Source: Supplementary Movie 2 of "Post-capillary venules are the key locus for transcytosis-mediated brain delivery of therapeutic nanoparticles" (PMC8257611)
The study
The authors use two-photon microscopy through a cranial window over the somatosensory cortex of living mice to follow liposome nanoparticles coated with an antibody against the transferrin receptor (RI7217), from the blood to the brain.

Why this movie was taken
It is part of the basic description of the nanoparticles in the circulation, before their handling by the vessel wall is analysed. Two panels, two recordings with swapped colours. Left: nanoparticles labelled with Atto 550 (RI7-L-A550, red) with FITC-dextran (green). Right: nanoparticles labelled with Atto 488 (RI7-L-A488, green) with TRITC-dextran (red). The dextran fills the blood plasma and outlines the vessel lumen; overlap of the two colours looks yellow. The text links the movie to post-capillary venules, but no vessel type is labelled in the frames. The mice are probably anaesthetised; time after injection is not given. The printed clock runs from 0 to 205 s over 42 frames, about 5 s apart. Scale bars 10 µm.

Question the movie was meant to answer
Where is nanoparticle signal found inside the vessels, is any of it linked to blood-borne cells, and how do such cells behave over time?

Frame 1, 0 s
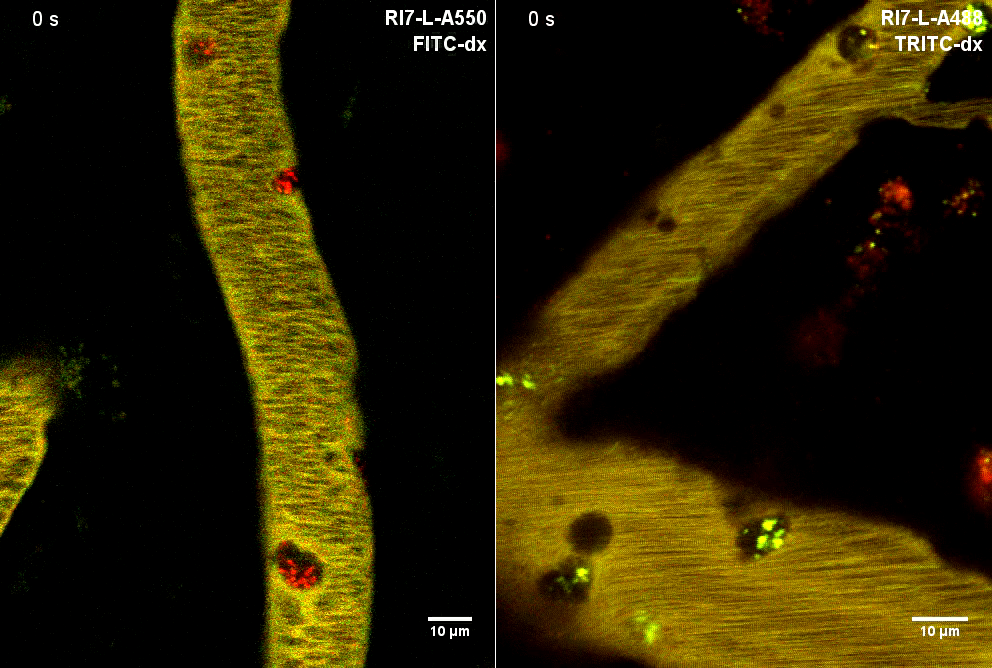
The system is the cortical microcirculation: endothelial tubes carrying plasma, red cells, platelets and leukocytes, with a barrier that keeps large solutes out of the brain. The nanoparticles' antibody targets transferrin receptor, which brain endothelium expresses, but blood-borne cells could also capture the particles. The movie asks where the particles reside and what their carriers do.

At the start, dextran stays within sharply bounded lumens, so the barrier looks grossly intact. The plasma shows both signals, consistent with many nanoparticles still circulating freely, though some channel bleed-through could add to this. Red cells exclude dextran and pass too fast to resolve, leaving only fine streaks across the lumen. A few small nanoparticle spots sit on the wall of the narrower right-hand branch beside its side capillary, and larger clusters lie at the right-hand vessel junction; endothelial binding could hold either.

Against that flow, several rounded cells about 8–10 µm wide appear as crisp dextran-free silhouettes, so they must be nearly stationary or slow. They are probably leukocytes held at the endothelium, which in other work favours venules. Several hold bright nanoparticle clusters, suggesting uptake or surface binding; a neighbouring round cell in the right panel has almost none, so association is selective. Smaller dark bodies there, about 3 µm, may be platelets.

Outside the right-hand vessels, cell-sized patches with mainly dextran-channel signal, and specks with signal in both channels, may be perivascular macrophages, although autofluorescence is possible. Motion cannot be judged yet.

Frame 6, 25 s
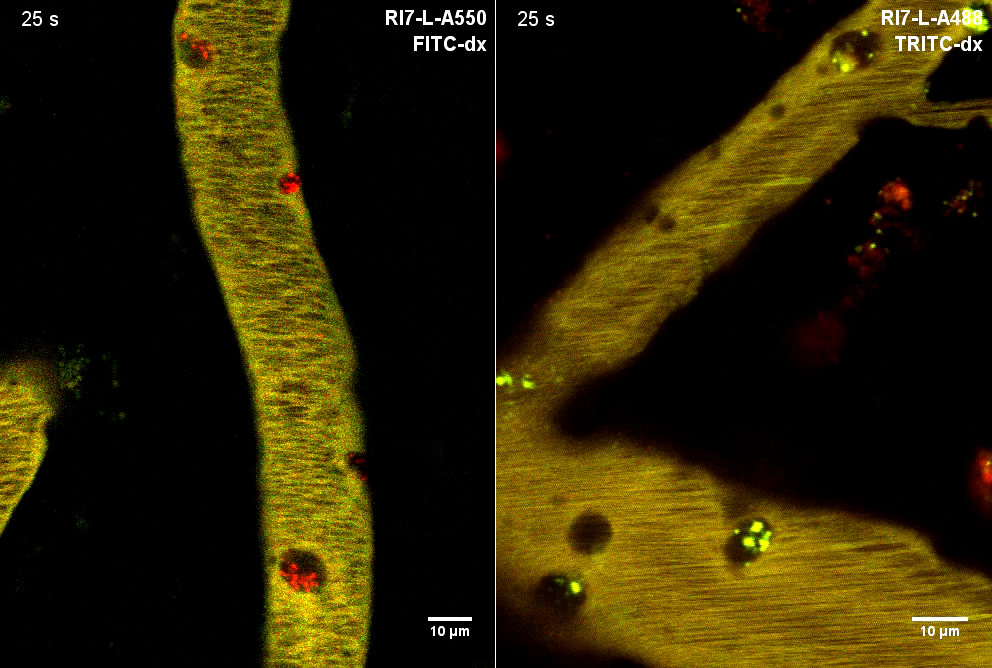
The nanoparticle-bearing cells stay at the wall against the flow, supporting adhesion to the endothelium, most likely by leukocytes. They are not static: the cell beside the upper wall of the large right-hand vessel shifts about 2 µm over 25 s, compatible with slow crawling (roughly 4–5 µm/min), and the lower-left carrier of that vessel moves farthest, about 3 µm toward and along its wall (near 7 µm/min). Neighbouring wall landmarks and the nearly nanoparticle-free round cell stay put, so tissue drift does not explain this. Blood keeps streaming past, and a cell-sized silhouette without obvious nanoparticle clusters appears in the left vessel only at 15 s, probably an unattached or briefly tethered cell.

The clusters stay with their carriers but change arrangement. In the lower-left carrier, several spots give way to one dominant spot as its outline becomes rounder. The round cell in the narrower branch first shows only small spots; from 15 s a large cluster brightens on one side of it. Vesicle traffic, cell reshaping or rotation through the optical section could all do this, so internalisation remains unproven. Another cluster deeper in the large vessel drifts and fades, probably as its carrier leaves focus. The small presumed platelets also persist, suggesting that they too are attached.

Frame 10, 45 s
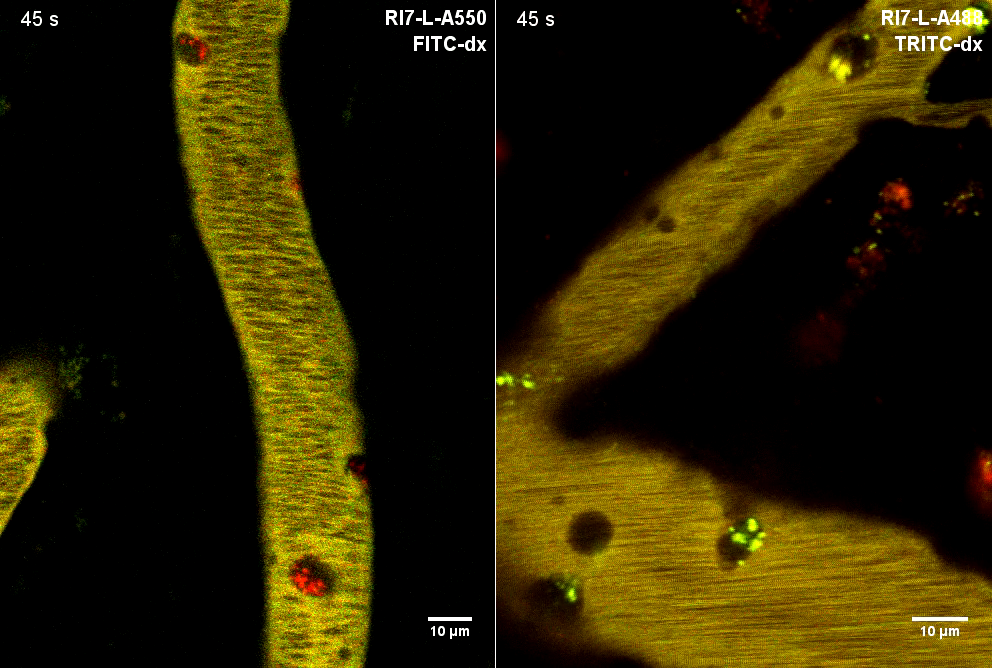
The nanoparticle-bearing cells keep crawling along the endothelium rather than being swept away, each at its own pace. In the left vessel, the large lower carrier advances steadily by about 2.5 µm in 20 s (7–8 µm/min), while the upper one barely moves along the vessel and only settles about 0.5 µm closer to its wall. Such different paces in one vessel suggest that each cell's own grip and motility matter, although local flow could differ too. In the large right-hand vessel, the upper-wall carrier moves about 1.5 µm; its bright clusters gather on the trailing side, leaving the leading side dark, perhaps because polarisation partitions vesicles from the nucleus. The lower-left carrier there slows to about 1.5 µm in 20 s. The nearly nanoparticle-free round cell remains fixed.

The round cell in the narrower branch stays put while its large cluster brightens further and comes to dominate one side, most simply by the cell turning in place or settling through the section.

The small wall-hugging carrier in the left vessel shrinks gradually to a trace. It probably slides around the vessel's curvature out of the optical section; nothing shows it entering tissue. A large silhouette prominent only at 30 s is probably a passing cell. The bright clusters at the right-hand vessel junction stay fixed, so endothelial binding or a stationary carrier are both possible.

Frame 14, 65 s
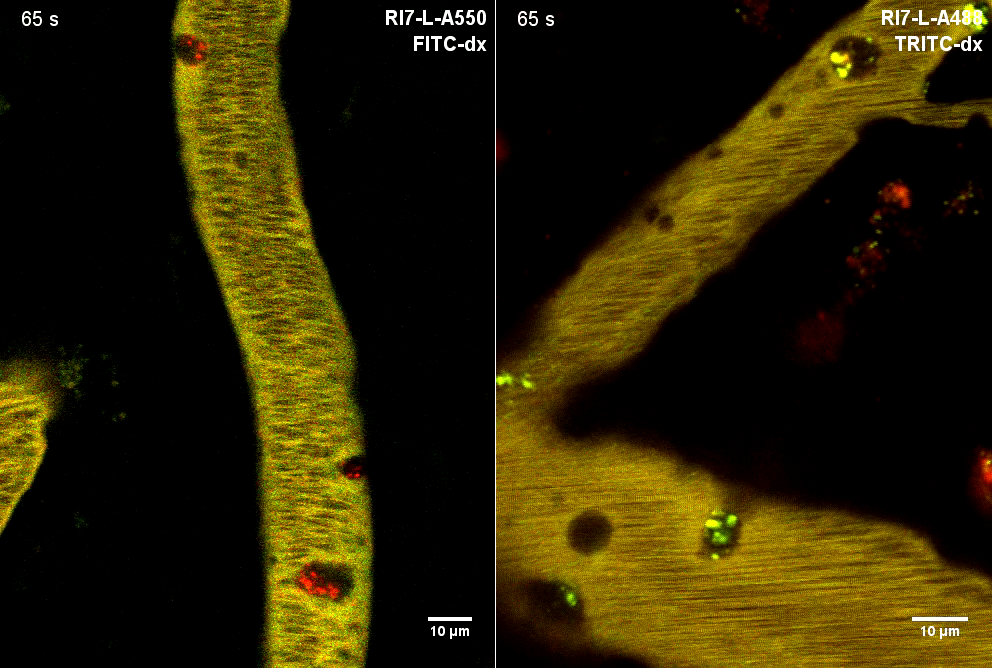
The carriers behave increasingly like motile, polarised leukocytes. In the left vessel, the large lower carrier stretches from about 11 to 13 µm and narrows slightly: its nanoparticle-poor front extends roughly 4 µm, mostly by 60 s, while its cluster-rich rear advances only about 1.5 µm. This extension is mostly across the vessel axis, which drag by the blood would not readily produce, so active crawling is likely, probably by actin-driven protrusion. The upper-left carrier barely moves.

In the large right-hand vessel, the upper-wall carrier's clusters move forward about 5 µm, fastest between 45 and 55 s, and its trailing edge follows by a similar distance, while its leading edge gains only about 2.5 µm. Its dark leading portion therefore shortens and the clusters come to span most of the cell, as if the rear catches up after a protrusion; tilting could look similar. Clusters travelling with these bodies show firm association, but not whether the particles are internalised. The nearly nanoparticle-free cell and the presumed platelets stay fixed, and dextran shows no new leak.

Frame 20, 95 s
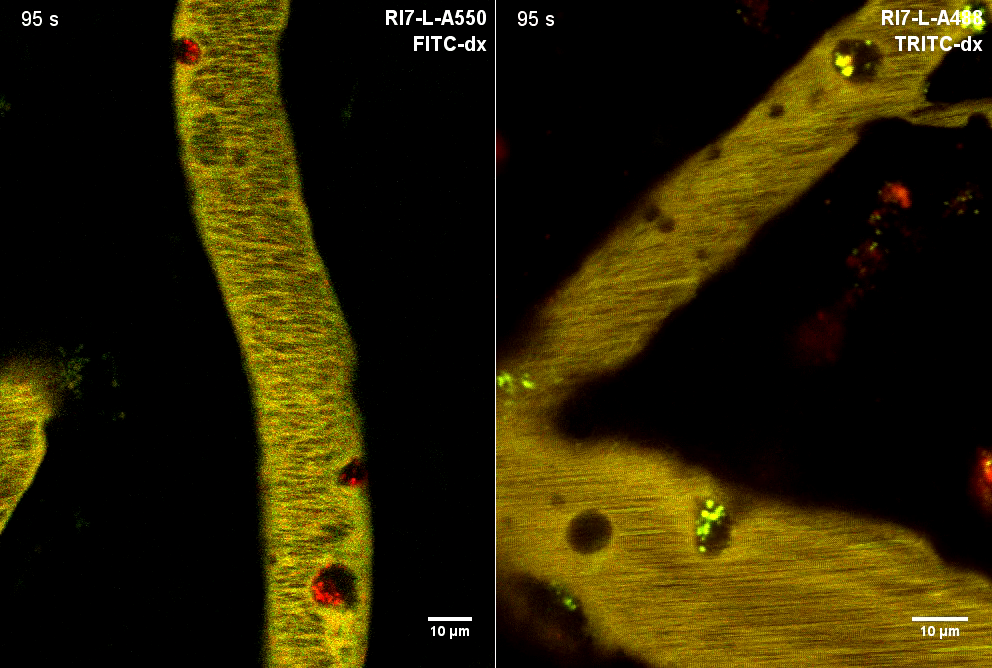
The large lower carrier in the left vessel now completes what looks like a crawling step. Its cluster-rich rear advances about 4 µm at a steady pace over the 30 s, while its nanoparticle-poor front gains less than 1 µm, so the cell shortens from about 13 to 10 µm and rounds up. Extension followed by rear retraction fits actomyosin-driven leukocyte motility and strengthens that reading over drag, and the clusters travel with the rear.

The large right-hand vessel's upper-wall carrier slows: its leading edge gains about 1–1.5 µm in 30 s and its clusters about 2.5–3 µm. It elongates, and the clusters line up along one side, showing that they redistribute within or on the cell, or that it turns. The upper-left carrier's profile shrinks against its wall, and the right panel's lower-left carrier loses its rounded outline as its clusters dim. Both are probably flattening against the wall or leaving focus; neither visibly exits the vessel. A small carrier on the left vessel's wall, just above the large one, instead becomes rounder and its clusters brighten as it comes into the section.

A cell-sized silhouette emerges beside the lower-left carrier at 70–75 s and fades by 85–90 s, and faint silhouettes appear in the left vessel at 95 s; these are probably briefly tethered or passing cells. The nearly nanoparticle-free cell stays fixed, so adhesion alone requires neither nanoparticle load nor crawling.

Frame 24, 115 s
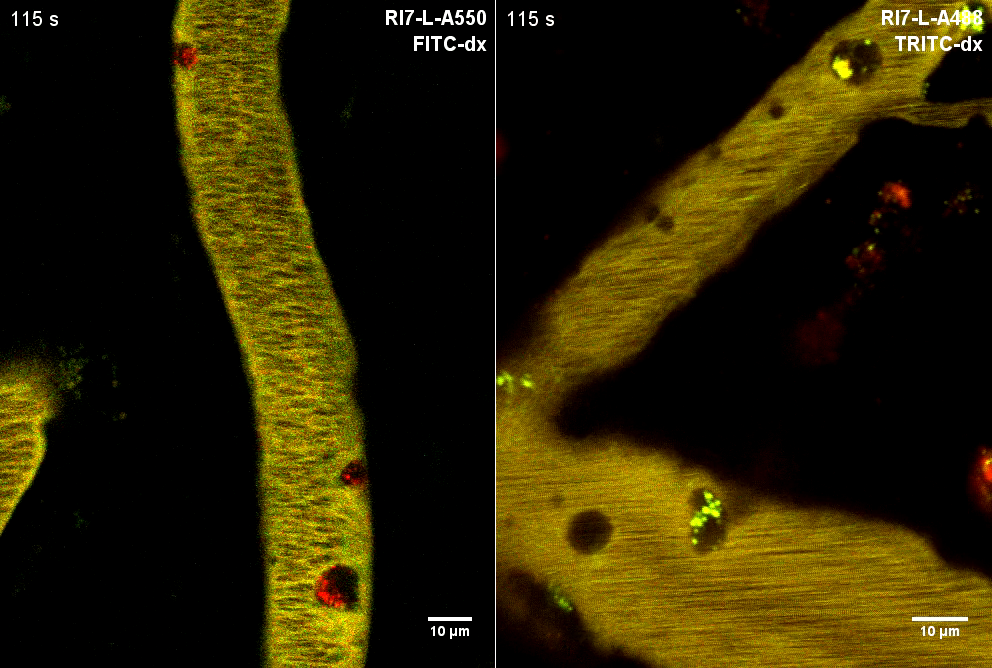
The crawling cells are now in a slower phase, still attached and keeping their nanoparticle clusters. After its earlier rear retraction, the large lower carrier in the left vessel stays compact and rounded and moves less than 1 µm in 20 s, with its clusters still at the rear. This fits stop-and-go motility, in which the cell pauses before protruding again. The upper-left carrier edges about 1–1.5 µm down the wall with little dextran-free profile left, probably flattened or partly out of focus; exit from the vessel is not shown.

The large right-hand vessel's upper-wall carrier continues at about 4–5 µm/min. Its clusters shift into an oblique band, with nanoparticle-poor regions on both sides, suggesting internal rearrangement or slow turning.

The faint left-vessel silhouettes were gone by 100 s, supporting passing cells. Two faint platelet-sized bodies in the narrower right-hand branch also disappear, by detachment or focus loss, while others remain. The nearly nanoparticle-free cell has not moved.

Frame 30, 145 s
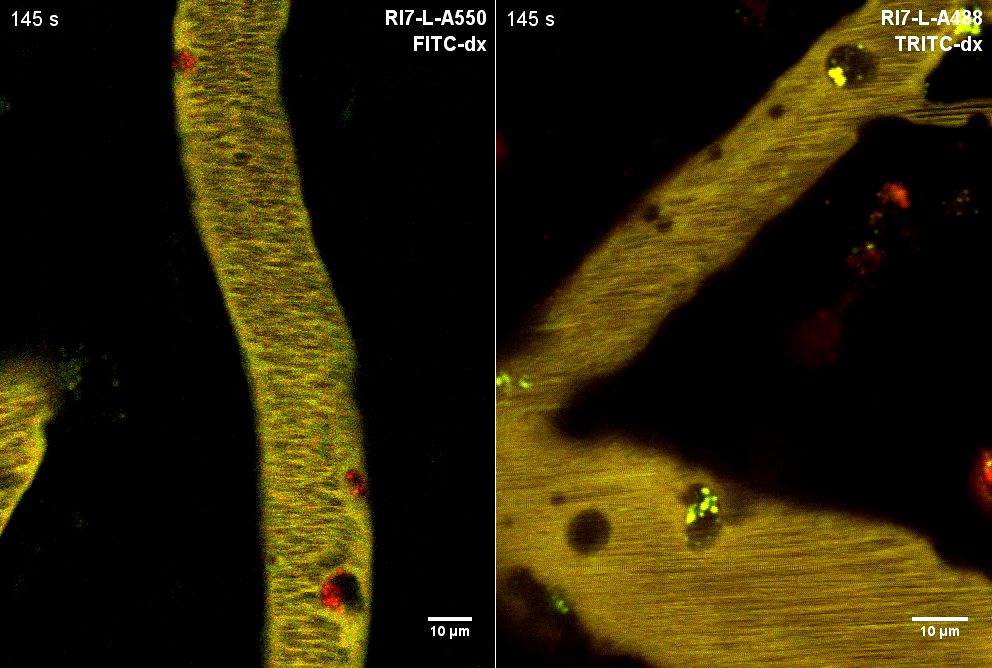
The attached carriers mostly stay in a slow phase, still gripping the endothelium and keeping their nanoparticle clusters. In the left vessel, the large lower carrier creeps only about 1–1.5 µm in 30 s, and its outline softens on the side facing the wall by 145 s. That could be the start of renewed protrusion or a changing section through the cell. The small carrier on the same wall, just above it, slides about 1.5 µm while its dextran-free profile shrinks, probably by flattening or leaving focus; exit from the vessel is not shown.

In the right panel, the large vessel's upper-wall carrier slows to roughly 2 µm/min, and its clusters gather toward one end beside a small nanoparticle-poor lobe. At the opposite wall, the lower-left carrier stays dim while a rounded dark lobe stands out beside its clusters, either part of the same cell or a second one. The round carrier in the narrower branch creeps about 1 µm, its cluster moving slightly further, so the cargo or the cell itself is probably rotating.

The presumed platelets there keep their positions but look sharper, and one small body lost earlier shows faintly again at its old place, making focus loss the likelier reason for the earlier disappearances. The nearly nanoparticle-free cell remains fixed.

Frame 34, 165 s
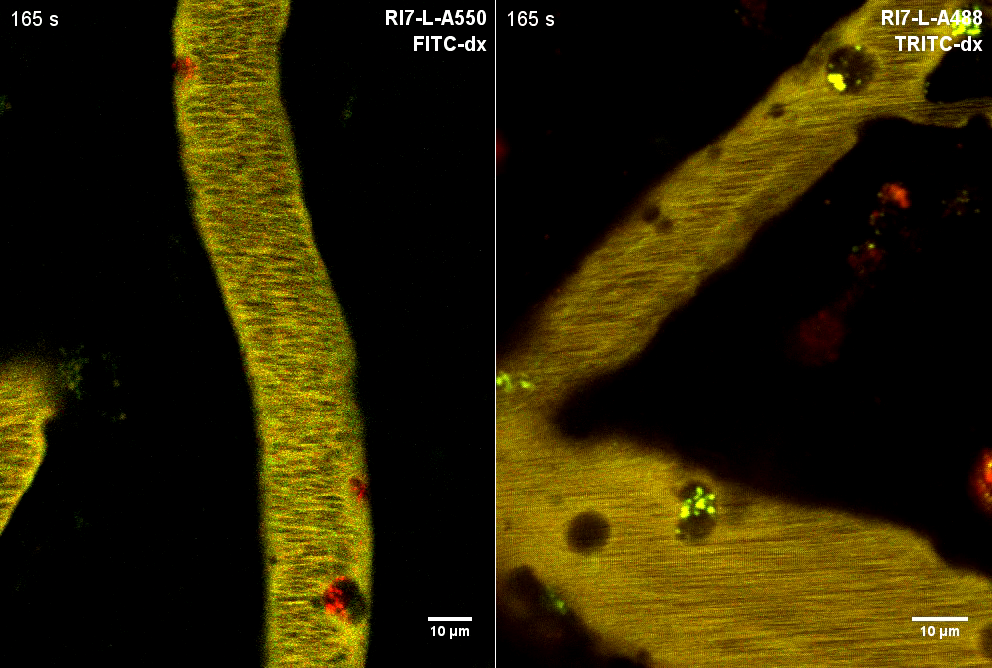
The carriers keep a slow hold on the vessel wall, creeping rather than taking another full crawling step. In the left vessel, all three carriers edge about 1.5–2 µm in the same direction along the vessel in 20 s (roughly 4–6 µm/min), while wall landmarks stay put. Because flow direction is not resolved, this common heading does not separate active crawling from flow-biased creeping. The large lower carrier now shows a dim, nanoparticle-poor margin reaching toward the vessel wall, either a spreading edge or the cell sloping through the section. Its clusters also reach farther into the previously dark region, through cargo redistribution or rotation.

The large right-hand vessel's upper-wall carrier moves about 1 µm and shortens slightly; its clusters again form a band between two nanoparticle-poor lobes. These could be nuclear lobes, but no nuclear label tests that. The round branch cell's cluster also shifts about 1 µm.

A new cell-sized silhouette edges into view far from the junction in the large right-hand vessel at 160–165 s. It shows no nanoparticle enrichment and advances about 1 µm in 5 s, so it is probably a nanoparticle-poor leukocyte moving along the endothelium. The first nearly nanoparticle-free cell and the junction clusters remain fixed. A platelet-sized body near that cell fades in place, probably by leaving focus.

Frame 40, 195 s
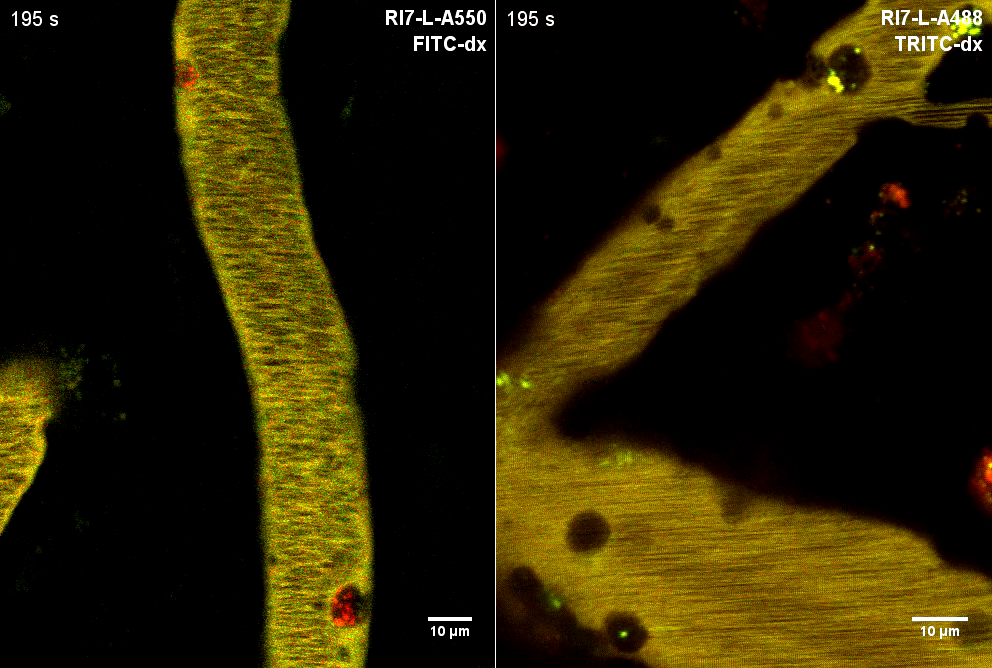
The upper-wall carrier in the large right-hand vessel gives up its slow hold. It creeps about 1.5 µm to 175 s, moves 2.5 µm by 180 s, then about 6 µm toward the vessel junction between 180 and 185 s. That is near 70 µm/min, above the mean monocyte patrolling speeds of about 12 µm/min in microvessels and 36 µm/min in arteries (PMC5742122), yet far below the roughly 5–30 µm/s of monocytes rolling in inflamed brain venules (PMC4102563). A slip on partly loosened adhesions is therefore likely, although faster movement between frames cannot be excluded. It slows again by 190 s, still carrying its clusters; by 195 s only faint specks remain farther along the wall. It has probably detached or left the section; exit into tissue is not shown.

The nanoparticle-poor silhouette far from the junction advances another 4 µm by 185 s, about 12 µm/min, then stops: cells without visible cargo crawl too. From 175 s, a round cell with one nanoparticle spot emerges at the opposite wall and is sharp from 180 s, newly captured or brought into focus. The sharp, fixed nearly nanoparticle-free cell argues against a large focus change.

At 190 s only, nanoparticle-rich streaks fill the side capillary of the narrower branch, probably a loaded cell or particle clump in transit. The branch carrier stays put, with a dark lobe beside it, a protrusion or a second cell. In the left vessel, the large carrier creeps about 2 µm, the upper-left one about 2.5 µm, and the small lower-wall carrier fades from view.

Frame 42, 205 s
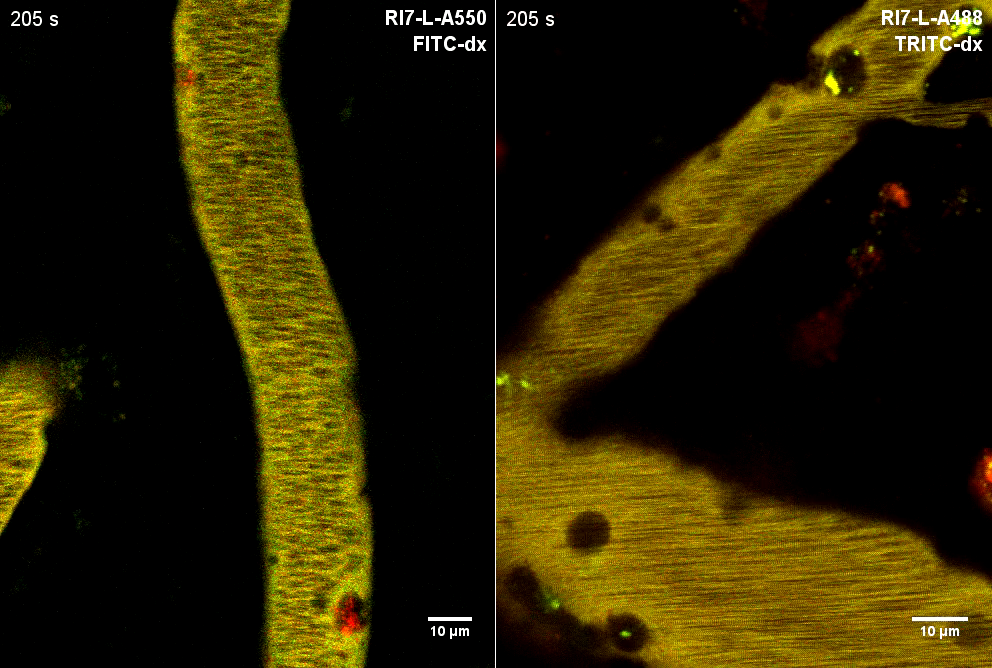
The released carrier in the large right-hand vessel has now left the visible wall: its last specks vanish by 200 s and do not return. The nearby junction clusters and the nearly nanoparticle-free cell stay sharp, so a general focus change is unlikely. Detachment or movement along the wall out of the section fits best; no cell is seen entering tissue.

The remaining cells hold on. The round cell at the opposite wall has kept its place and single nanoparticle spot for about 25 s, consistent with firm adhesion, and the nanoparticle-poor cell far from the junction has stopped advancing. In the branch, the carrier's clusters draw into a more compact patch, through cargo movement or slight rotation. The left vessel's large carrier creeps another 1.5–2 µm in the same direction, its clusters moving with it.

Over the whole movie, nanoparticle signal appears in plasma, in fixed spots at the vessel wall, and in clusters carried by some, but not all, probable leukocytes that adhere, crawl and sometimes let go. Their identity and particle internalisation remain untested here, and dextran shows no gross leak.

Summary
Brain endothelium kept the plasma dextran within the vessel lumens, with no new gross leak, while some blood-borne cells resisted the flow and held nanoparticle clusters. These cells, about 8–10 µm wide, are probably leukocytes adhering to the endothelium. From 0 to 45 s they stayed at the wall, shifting by micrometres as blood streamed past. By 65 s the large carrier in the left vessel had extended a nanoparticle-poor front; by 95 s its cluster-rich rear had steadily caught up, and it then crept on more slowly, covering about 15 µm in 205 s. In the large right-hand vessel, the upper-wall carrier travelled about 13 µm by 165 s while its clusters rearranged, then sped up from 175 s, slipped about 6 µm at 180–185 s and was gone by 200 s, probably released or out of the section. One nearly nanoparticle-free cell stayed fixed throughout, while another nanoparticle-poor cell advanced about 5 µm between 160 and 185 s. A cell holding one nanoparticle spot emerged at the opposite wall from 175 s and stayed.

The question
Nanoparticle signal is found in the plasma, apparently as freely circulating particles; in small fixed spots at the vessel wall; and in bright clusters on or in some blood-borne cells. The movie shows the cell association clearly: clusters move with the cells' dextran-free silhouettes (0, 45, 115 and 165 s). Carriers adhere, creep at a few µm/min and reshape; one lets go or leaves the section (180–200 s), and another emerges from 175 s and stays to 205 s. A one-frame burst of nanoparticle signal in a side capillary (190 s) suggests that loaded cells or clumps also pass in the flow. No carrier is seen leaving a vessel. The answer is partial for mechanism: cell identity, internalisation versus surface binding, and dependence on the antibody are untested here. The fixed clusters at the right-hand vessel junction could be endothelial or cell-borne. Bleed-through may add to the plasma signal.

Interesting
Nanoparticle loading is selective: one nearly empty cell stays fixed beside loaded, moving ones, yet a second nanoparticle-poor cell crawls at about 12 µm/min, close to the mean speed reported for patrolling monocytes in microvessels (PMC5742122). Motility therefore does not require visible cargo, and load and movement may be unrelated; two such cells are too few to decide. Ly6G and monocyte labels, with non-targeted liposomes as a control, would test it.

The left vessel's large carrier keeps its clusters mostly at the rear while its front extends (45–115 s). Vesicles may be sorted by polarity or displaced by the nucleus. The pattern is moderately clear, though rotation could mimic it; fast volumetric imaging with nuclear and lysosomal labels would distinguish these.

Specks outside the vessels carry signal in both channels in both panels, although the dyes are swapped, and the brightest right-hand patches are mainly in the dextran channel. The right-hand patches fade by about a third to two thirds over the movie while the plasma signal falls by roughly a tenth, as a fixed pool would if it bleached. Broad autofluorescence, or perivascular macrophages that took up dextran and particles, could explain this; it is no evidence by itself for nanoparticle delivery to tissue. Confidence is low; imaging before injection, spectral detection and CD206 labelling would test it.

